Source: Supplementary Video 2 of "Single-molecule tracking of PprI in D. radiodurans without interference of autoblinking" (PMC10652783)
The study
The authors want to track single molecules of the DNA repair factor PprI, tagged with the photoconvertible protein mMaple3, in live Deinococcus radiodurans. Some bacteria, including this one, are known to give spurious fluorescent spots without any label ("autoblinking"), so they compare unlabelled and labelled cells in three imaging media: rich TGY, PBS and minimal medium (MM).

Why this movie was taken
It is the unlabelled control in PBS. Wild-type cells carry no fluorescent marker; they were grown in TGY, washed six times in PBS and held on an agarose pad. After pre-bleaching with strong 561 nm light (23.0 mW), they were filmed with low 561 nm excitation (2.7 mW) and weak 405 nm activation light, using near-TIRF (HILO) illumination and an EMCCD camera. Single greyscale panel; brightness is emission under 561 nm excitation, not a tagged protein. 300 frames, 0.01746 s per frame (about 5.2 s in all). Scale bar 5 µm.

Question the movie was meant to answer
What background and spot-like fluorescence, if any, do unlabelled cells give in PBS under single-molecule imaging conditions, and how bright and lasting is it?

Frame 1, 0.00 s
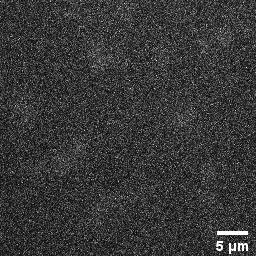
The cells are wild-type *Deinococcus radiodurans*, non-motile cocci roughly 2 µm across that usually stay joined as pairs and tetrads inside a thick, layered envelope (PMC6707255). In other work, their PprI is a protease that, after DNA damage, cleaves the repressor DdrO and releases the repair genes (PMC4374696). Here PprI carries no mMaple3, so any light must come from the cells' own molecules, the PBS pad or the glass. The best-supported source of autoblinking in this species is fluorescent molecules, mostly from the TGY medium, that bind the cell envelope for a moment and leave; mutants without carotenoids blink just as much (PMC6145920). Each brief binding mimics a single tagged molecule. In that work, washing TGY-grown cells in PBS cut blinking to a minimal level but did not abolish it. The movie tests how much remains here.

At the start the cells are nearly dark. A few diffuse patches rise barely above the background and mark cells with residual autofluorescence left after pre-bleaching. One 17 ms exposure is too noisy to outline them, but exposures averaged together resolve the patches as pairs, short chains and a tetrad-like clump. No cell shows a convincing single-emitter spot; the isolated bright specks are smaller than a diffraction-limited image should be and lie everywhere, as camera noise would.

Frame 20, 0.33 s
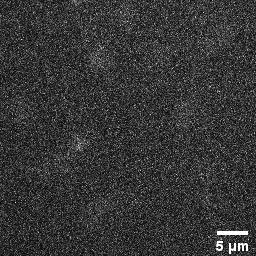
The unlabelled cells autoblink: an emitter that is not mMaple3 lights at the rim of the tetrad-like clump for exactly two exposures, 0.23 and 0.24 s, and is absent just before and just after. Its bright state thus lasted about 0.035 s. That is close to the mean stay of about 0.06 s implied by the unbinding rate of roughly 18 per second reported for autoblinkers in this species (PMC6145920), so a medium molecule binding the envelope and leaving is the simplest reading; a dark state or bleaching would look the same. The first exposure is broader and about three times brighter than the second. Two emitters, or one moving before it settled, could explain that.

By 0.31 to 0.35 s a pair of cells elsewhere has a weaker, broader bright point where fainter light had already flickered, and another group shows a faint point for a single exposure at 0.30 s; both are only candidate blinks. The diffuse patches keep their places, which supports reading them as immobile cells with residual autofluorescence, and show no clear overall fading.

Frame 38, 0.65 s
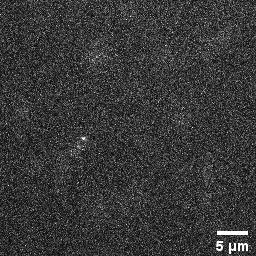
The pair of cells that gave only a candidate blink at 0.33 s now autoblinks clearly, twice. Its earlier broad glow sinks back by 0.44 s. A compact spot then lights at the pair's rim for three exposures, 0.54 to 0.58 s, and is gone at 0.59 s. From 0.63 s a second spot rises about 0.8 µm away along the same rim, weak at first, and by 0.65 s it is brighter than anything else in the field. Each switched on within an exposure or two, too abruptly for a cell to have made new pigment. A fluorescent molecule settling on the envelope fits best with other work, where added 405 nm light did not change the rate of such events (PMC6145920); an existing molecule leaving a dark state would look alike.

The two spots could be two molecules or one that moved during the 0.05 s gap. A faint third point, farther inside the pair, shows at 0.52 s and from 0.63 s, so more than one emitter is likely. Tracking that bridged the gap could join the rim spots into a false step of PprI.

The other groups keep their faint glow without clear fading or convincing spots, so blinking is sparse and uneven between cells.

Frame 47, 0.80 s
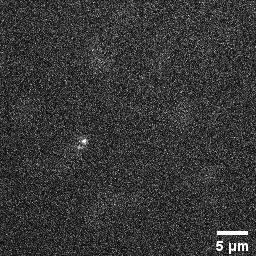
The autoblinking pair stays bright: a compact spot at its rim is present in every exposure from 0.63 to 0.80 s, so the emission has lasted about 0.17 s, far longer than the first blink. That is long enough to be linked into a track, as a tagged PprI molecule would be.

The spot wanders. It moves about 0.35 µm to one side by 0.68 s, then turns and travels about 0.6 µm by 0.75 s, and drifts back slightly by 0.80 s. The cells do not shift, so this is not pad drift. Two fixed emitters trading brightness would move the centre only along the line between them; this path bends while the spot mostly stays compact, so one molecule moving over the cell surface is better supported, although three or more fixed emitters could still imitate it. In other work about half of autoblinking molecules slide along the envelope (PMC6145920), though the single track here looks several times faster than the average reported there.

At 0.80 s the spot is brighter and broader, and a weaker point about 1.3 µm away lies where one showed at 0.66 s, so a second emitter, held in place, is probably also present. The other cells show no sustained blinking or clear loss of autofluorescence.

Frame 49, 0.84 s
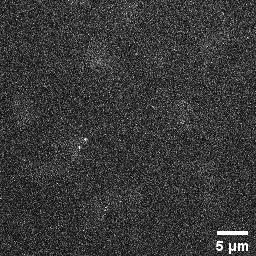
The autoblinking pair now has two emitters lit at once. As the main spot dims from 0.80 to 0.84 s, a second point lies farther inside the same pair, clear at 0.80 and 0.84 s at the same place and barely above the noise at 0.82 s. Its return to one position makes chance noise unlikely. By 0.84 s the two are about 1.6 µm apart, clearly separate and within a factor of two in brightness, which a single moving molecule cannot explain.

The main spot weakens over two exposures rather than vanishing in one. That would fit several overlapping emitters going dark one after another, although one molecule flickering within exposures, together with EMCCD noise, could look similar. Its centre also shifts about 0.35 µm away from the second point. After its earlier wandering this is probably more movement along the rim, though the loss of one emitter from a blended image could contribute. The inner point shows no such movement, so one pair seems to hold a mobile and a fixed emitter together.

Elsewhere the cells keep their faint autofluorescence without a sustained blink.

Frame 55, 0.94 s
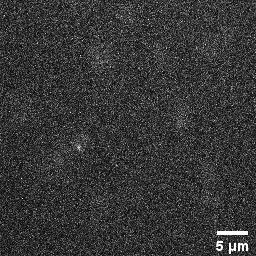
The autoblinking pair switches which of its emitters is bright. The outer of the two points dominates at 0.86 and 0.87 s while the inner one nearly disappears. At 0.89 s neither is clear. By 0.93 s both sites are lit again, weakly and separately, and at 0.94 s the inner one is a compact spot within about 0.1 µm of where it lay at 0.84 s, while the outer one has gone.

Because both sites are lit in the same exposure at 0.93 s, one molecule running 1.6 µm between them is not needed and cannot explain the alternation. The inner emitter has now been seen at one place several times since 0.52 s, with dim spells between. That fits a molecule held in the envelope that flickers between bright and dim, or a binding site that takes up one molecule after another, and does not fit simple bleaching. The outer emitter ends its long bright period of about 0.3 s in the last exposures. Tracking could link the alternating sites into a false fast jump of PprI.

The other cells keep only faint autofluorescence.

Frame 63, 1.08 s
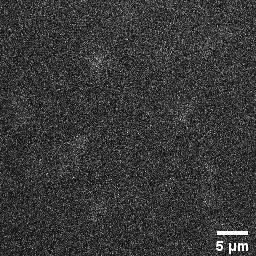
The autoblinking pair goes dark, then fires one short burst. The inner emitter, bright at 0.94 s, is gone one exposure later. From 0.96 to 1.03 s every exposure shows only the pair's diffuse autofluorescence, so the cells are still there and only the emitters have left, bleached or gone dark.

A compact spot then lights in the same pair for two exposures, 1.05 and 1.07 s, as bright as the earlier main spot, and is absent at 1.03 and 1.08 s. It lies about 1.2 µm from the inner site, so it is not recovery of that emitter. It does lie within about 0.3 µm of where the wandering outer emitter was at 0.68 s, and about 0.8 µm from where that one was last seen. The outer emitter recovering after moving in the dark, or a new molecule landing on the same part of the rim, are both possible. Its sharpness within an exposure suggests it was attached to the cell. Tracking that bridges dark gaps could join it to either earlier spot as a false PprI displacement.

Another group looks slightly brighter at 1.06 and 1.08 s, but not beyond its usual flicker. Blinking thus remains sparse, and the other cells' autofluorescence shows no clear loss.

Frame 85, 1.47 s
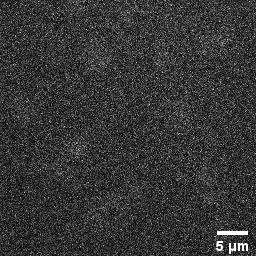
The cells enter a quiet phase: from 1.08 to 1.47 s no exposure shows an emitter as compact and bright as those at 0.65 to 1.07 s. Those emitters are therefore dark, bleached or gone. In other work autoblinkers keep arriving at a steady rate (PMC6145920), so a gap of 0.4 s may be no more than chance between rare events.

The cell groups keep their faint, broad autofluorescence in the same places, with no loss beyond the frame-to-frame flicker. This suggests a pool of many dim molecules that survived pre-bleaching and bleaches slowly, if at all, under the weaker 561 nm light. Such a pool raises the background, but is too spread out to pass easily for a single PprI molecule.

The pair that blinked earlier looks slightly more concentrated again. A faint point returns at its inner site at about 1.24, 1.31 and 1.38 s, more often than noise alone should give at one place. A weak molecule held there, flickering or replaced by others, would fit; each appearance by itself is only a candidate blink.

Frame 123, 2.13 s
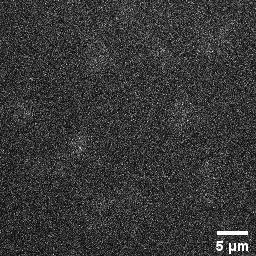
A new group of cells autoblinks near the start of this interval, then only weak flickering remains. At the rim of a pair about 5 µm from the earlier blinker, and part of the same chain, a compact spot is clear in three exposures from 1.50 to 1.54 s, with a faint rise just before and a faint tail to about 1.57 s. It stays within about 0.15 µm, as a molecule held at the envelope would. Its gradual onset and loss suggest changing brightness rather than one clean switch, although noise blurs the difference.

The pair that blinked earlier stays the most distinct. A point keeps returning to its inner site, strongest at 1.50, 1.55, 1.69, 1.76 and 1.92 s, mostly within about 0.3 µm of where it was bright at 0.94 s. Its extra glow is therefore partly this one hotspot, not just more autofluorescent material or better focus. In other work, molecules that bind the envelope and stay put make such hotspots, some lasting over 1 s (PMC6145920). Repeated binding at one site would also fit. A tracker could read it as a bound PprI molecule seen again and again.

The cell groups otherwise keep their faint autofluorescence in place, with no steady fading, so the dim pool still appears resistant to this 561 nm dose.

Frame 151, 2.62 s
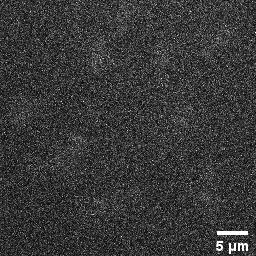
The cells are quiet: no exposure from 2.13 to 2.62 s shows an emitter as compact and bright as the early blinks. About 1 s has now passed since the last clear burst, at 1.50 to 1.54 s. In other work, added 405 nm light does not raise the rate at which autoblinkers appear (PMC6145920), so its presence here need not have shortened the wait.

The pair that had been most distinct is still slightly tightened at 2.22 s, then mostly shows a broader glow, and by 2.62 s it hardly stands out from its neighbours. The point at its inner site has stopped returning. That supports reading its earlier excess as one or a few molecules held there that have now gone dark or left, since extra autofluorescent material or better focus should persist.

In another pair, faint points appear several times between 2.55 and 2.60 s within about 0.5 µm of each other. They barely exceed the noise and are only candidate blinks. The other groups flicker in place without a shared decline, so their diffuse autofluorescence still shows no clear bleaching.

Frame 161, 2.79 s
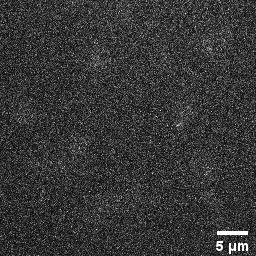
The quiet phase ends as a pair of cells autoblinks, with a weaker, probable blink in another pair about 13 µm away almost at once. In the first, an emitter is lit in four exposures from 2.74 to 2.79 s, brightest at 2.76 s. It shifts by about 0.6 µm at 2.78 s and is back near its first place at 2.79 s, so it may be sliding on the cell surface, though noise adds to the apparent movement. At 2.79 s a second emitter brightens at the edge of the other pair for one exposure, little above the noise, with hints there from 2.72 s.

The distance rules out one molecule moving between groups. The close timing may be chance, since the remaining cells show no shared brightening. Both points lie on cells rather than on the bare pad between them, so the emitters were probably bound to the cells.

These blinks show that the supply of emitters was not exhausted. That is expected if fresh molecules keep binding from outside, as other work found, at a rate that did not depend on 405 nm light (PMC6145920). For PprI tracking, false spots can thus arise seconds after pre-bleaching, while the diffuse autofluorescence shows no clear decline.

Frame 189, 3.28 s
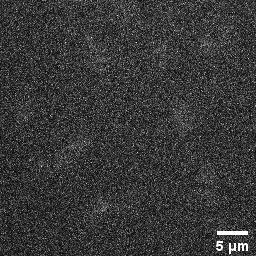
One small group of cells, quiet until now, autoblinks for about 0.4 s, the longest activity so far. A compact spot switches on there at 2.81 s and stays lit, mostly faintly, near one edge of the group until 2.95 s. It brightens at 2.97 and 3.00 s after shifting about half a micrometre inward, goes dark from 3.02 to 3.07 s, and is lit again from 3.09 to 3.21 s, bright at 3.14 and 3.18 s, on the far side of the group. From first to last it has crossed more than 1.5 µm while the cells stayed still.

A single molecule sliding over the cell surface would give this path, with about 0.9 µm covered during the dark gap. A second molecule binding after the first had left would fit equally well there, but within the first stretch the steady shift between exposures favours movement. In other work about half of autoblinkers move along the envelope, though on average more slowly than this one seems to (PMC6145920). This is the most serious false signal so far for PprI tracking, because it would give a long, mobile track.

The emitter that lit elsewhere at 2.79 s has faded by 2.88 s, while the diffuse glow beside it stays. By 3.23 to 3.28 s the cells are quiet again. The broad autofluorescence still shows no steady fading.

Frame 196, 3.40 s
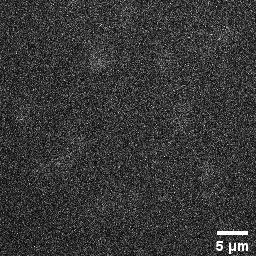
The cells stay quiet from 3.28 to 3.40 s: no exposure shows a compact spot like the earlier blinks. Even a burst of one exposure should have been seen, so the emitter that crossed one small group until 3.21 s, and the earlier ones, were all dark, bleached or gone for this 0.12 s.

A group that looks tighter than the rest at 3.28 s is weaker and broader from 3.32 s onward, which leaves it a candidate blink at most. Another group becomes the most distinct by 3.37 to 3.40 s, but its glow is spread over roughly a cell's width. Several dim emitters within the cells, or one out of focus, could contribute, although the change is close to photon and camera noise.

The remaining groups flicker in place without a shared decline. The diffuse autofluorescence thus persists through this silence, suggesting that it does not depend on the few bright blinkers.

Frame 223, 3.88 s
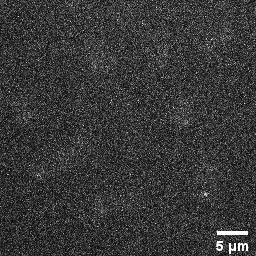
Three groups of cells autoblink in turn. First, a spot lights for three exposures, 3.56 to 3.60 s, at the rim of the tetrad-like clump, within about 0.2 µm of the point that blinked at 0.23 s. Return to one place after more than 3 s suggests a favoured binding site, or one molecule with a long dark state. Then a pair at the field's border flashes brightly for one exposure at 3.70 s.

In that same exposure an emitter lights on the small group that was active until 3.21 s. It stays weakly lit in most exposures and sharpens into the field's brightest compact spot by 3.88 s. It sits on those cells, not on the bare pad, so an envelope-bound molecule is likelier than debris. It keeps to within about half a micrometre and edges slowly across the cell, so it is nearly immobile rather than diffusing freely.

Another group shows faint points that return to one place from 3.44 to 3.53 s and again near 3.74 s, a candidate weak hotspot. Emitters thus still appear at scattered cells late in the movie, while the diffuse glow shows no steady decline. For PprI tracking, the slow spot could pass for a bound molecule.

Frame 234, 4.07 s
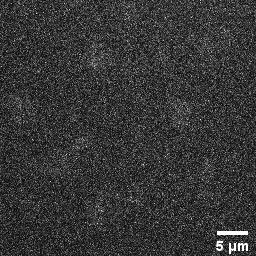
The emitter on the small cell group blinks repeatedly. Its spot, brightest at 3.88 s, weakens by 3.91 s and is absent at 3.93 and 3.95 s. It is compact and just as bright from 3.96 to 4.00 s, within about 0.25 µm of its old position, then faint at 4.02 s and gone by 4.03 s. Recovery so near the same point after two dark exposures shows that the first loss was probably not bleaching. One bound molecule entering and leaving a short dark state fits well, though a small cluster, or a second molecule binding at the same site, could look alike. The final loss may be another dark state, bleaching or unbinding.

Throughout, the spot lies on the cells and continues its slow shift, about 0.5 µm in all since 3.70 s. Such creeping along the surface fits a molecule in or on the envelope and not an impurity fixed to the glass. For PprI tracking, bridging the gap would yield one long, slow false track.

Another group's glow is somewhat stronger from 3.95 to 4.03 s but stays cell-sized, so it is not a blink. The diffuse autofluorescence otherwise persists in place without steady fading.

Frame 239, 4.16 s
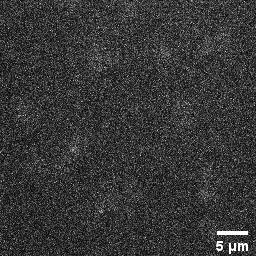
The cells are quiet again, and the emitter that blinked repeatedly on the small group stays dark: no exposure from 4.07 to 4.16 s shows a spot there. It has now been dark for about 0.13 s, longer than its earlier gap of two exposures, so a longer-lived dark state, bleaching or unbinding becomes more likely than another short flicker, though one gap is a poor guide to the next.

Several groups instead tighten weakly for one exposure, two of them at 4.09 s and two at 4.16 s. In one of these groups the point at 4.09 and 4.16 s lies at the same place, to within about 0.2 µm, as one seen at 4.05 s and others near 3.5 s. Such repetition at one spot is more than chance photon clustering should give, so a dim molecule held there, or a favoured binding site, is probable. The others remain candidate blinks at most.

The broad autofluorescence stays at the same cell groups, rising and falling without a shared decline, again separating this dim pool from the sparse bright blinkers that could be mistaken for PprI.

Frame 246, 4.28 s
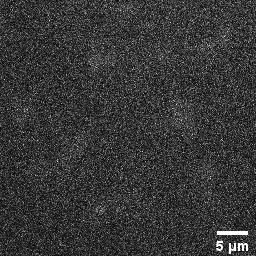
The cells remain mostly quiet, but two groups show weak emitters. In the pair that was most active early in the movie, a compact point present at 4.16 s is brighter at 4.17 s, at nearly the same place, and gone by 4.19 s. Two exposures in succession, the second stronger than noise reaches anywhere between the cells, make this a brief, weak autoblink. It lies about 0.7 µm from the inner site where this pair held its early hotspot, so it is probably another molecule on the same cells.

In another group, the faint point seen at 4.16 s is lost by 4.19 s, then appears again several times from 4.21 to 4.28 s within about 0.4 µm. It has kept returning to this place, so a dim molecule flickering in the envelope, or repeated binding at one site, is more likely than chance, although each appearance is close to the noise.

No emitter matches the spot at 3.88 s. Elsewhere, one group's glow is slightly stronger at 4.28 s but cell-sized, as expected from many dim molecules; such a pool would be hard to mistake for a single PprI, unlike a recurring point.

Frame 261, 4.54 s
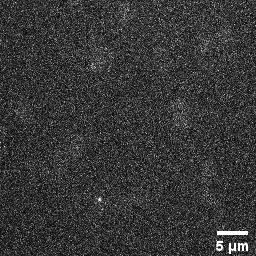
The cells autoblink again, in two groups. In one pair a faint point shows for an exposure at 4.31 s. About 1.2 µm away on the same pair, a compact spot then rises at 4.37 s, is bright at 4.38 and 4.40 s, and is absent on either side, so its emitter was lit for about 0.05 s. That is close to the mean stay of about 0.06 s implied by the unbinding rate in other work (PMC6145920). It does not move, which suggests a molecule held in the envelope.

The second emitter lights at 4.54 s as the brightest spot in the field, in the group whose faint point kept returning up to 4.31 s and was seen near the same place at 4.50 s. The new spot lies about 1.5 µm from that point. A separate molecule elsewhere on the same cells is more likely than one making that jump and then appearing sharp, though movement is possible. Linking the two sites would give a false fast PprI step.

The remaining groups keep their faint autofluorescence in place without a shared decline, so blinking persists while the dim pool hardly changes.

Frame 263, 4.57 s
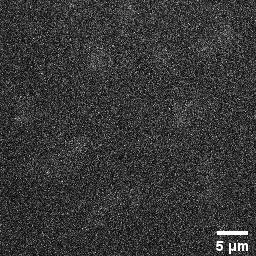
The emitter that was the brightest in the field at 4.54 s is lit in that one exposure only: its site is dark at 4.52 s and again at 4.56 and 4.57 s. Its bright state therefore lasted under about 0.035 s. Appearance and loss in single steps fit one molecule binding and leaving, or entering a dark state, better than a cluster fading piece by piece. It lay on the cells, where only a faint, broad autofluorescence remains. For PprI tracking, so short a burst could be removed by requiring longer tracks, unlike the recurring spot at 3.88 to 4.00 s.

Another group keeps a weak point at its edge from 4.54 to 4.56 s, which is lost by 4.57 s. A dim point elsewhere holds nearly the same place at 4.56 and 4.57 s. Bound emitters could explain both, but they remain candidate blinks. The diffuse autofluorescence otherwise stays in place, with changes no larger than its usual flicker.

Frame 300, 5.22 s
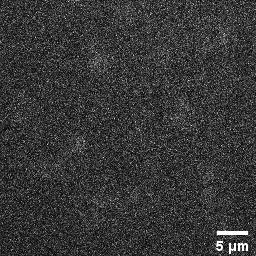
The cells end the movie mostly quiet, with no blink as strong as those at 3.88 or 4.54 s, but weaker ones continue. On the small group that held the spot at 3.88 s, a point lights for one exposure at 4.80 s and for three from 4.94 to 4.98 s, close to where that emitter first lit at 3.70 s. The pair that blinked at 2.76 s gives faint points at 4.70 to 4.77 s, and its neighbour flickers repeatedly until about 5.2 s. Blinks therefore keep returning to the same few cells, as favoured binding sites or long-lived bound molecules would make them. Another group tightens to a weak point at 5.12 s, only a candidate.

The broad autofluorescence of all cells together is at least as strong at the end as at the start, so bleaching over 5 s is too small to see. Overall, unlabelled cells in PBS give a faint, lasting background plus sparse blinks on the cells, mostly of one to four exposures but sometimes lasting 0.3 to 0.4 s and moving. Short tracks could be filtered out; the longer ones could still pass for PprI. How PBS compares with TGY or MM cannot be judged from this movie alone.

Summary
Unlabelled *Deinococcus radiodurans* cells in PBS emitted two kinds of light: a faint, cell-sized autofluorescence that stayed in place and did not fade, and sparse compact blinks. The first clear blink came at 0.23 s. One pair was then the most active from 0.54 to 1.07 s: a wandering emitter at its rim, lit for about 0.3 s, shared the pair with a fixed one farther inside, which kept returning faintly until about 2 s. A neighbouring pair blinked at 1.50 to 1.54 s and a distant one at 2.74 to 2.79 s. From 2.81 to 3.21 s a spot crossed more than 1.5 µm over one small group, and from 3.70 to 4.02 s another crept about 0.5 µm on the same cells. Shorter blinks came at 3.56 to 3.60, 3.70, 4.16, 4.37 to 4.40, 4.54 and 4.94 to 4.98 s.

The blinks lie on the cells: cells cover about 15% of the measured field yet carry all of the strongest spots. Known work explains such spots by medium-derived molecules that bind the envelope and leave after about 0.06 s on average, independent of 405 nm light, half of them sliding along it (PMC6145920). The short, recurring and moving spots fit that, though the movie cannot exclude dark states or identify the molecules.

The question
The movie answers this largely. Unlabelled cells in PBS do give spot-like fluorescence, about a dozen clear episodes in 5.2 s over the whole field. Most last one to four exposures (under about 0.07 s), but three lasted 0.3 to 0.4 s and moved, so some could pass for tracked PprI. The background is a weak autofluorescence, the same at 0.00 and 5.22 s. Absolute brightness is unknown, because there is no photon calibration. Scaling each companion movie by its own noise gives a rough comparison, if the displays are linear: spots of equal strength were about as frequent in MM, four to five times more frequent per cell area in TGY, and about seven times more frequent in PprI-mMaple3 cells in PBS, while the cells' diffuse glow was about five times stronger in TGY. Each condition is one field, so these are indications only; the order agrees with PMC6145920.

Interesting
1. Unlabelled cells gave moving spots, at 0.63 to 0.93 s and 2.81 to 3.21 s, with an apparent diffusion near 0.6 µm²/s, about ten times the average reported for mobile autoblinkers. Confidence is moderate for movement and low for the speed, since several emitters may be joined. Faster imaging with cell outlines could separate the two.

2. Blinks recur at the same sites: the early pair's inner point over about 2 s, one clump's rim at 0.23 and 3.56 s, and the small group at 3.70 and 4.94 s. This suggests favoured binding sites, perhaps septa, where other work found autoblinkers concentrated (PMC6145920). Confidence is moderate for recurrence and low for the cause. A membrane stain, and washing out or adding back medium while filming, would test binding against photoswitching.

3. The diffuse autofluorescence persists while blinkers come and go, which may mean two chemically different pools. Confidence is moderate that the two behave differently and low about their chemistry. Carotenoid-free mutants blinked normally in other work, so emission spectra, stronger bleaching and isolated envelopes would be better tests.

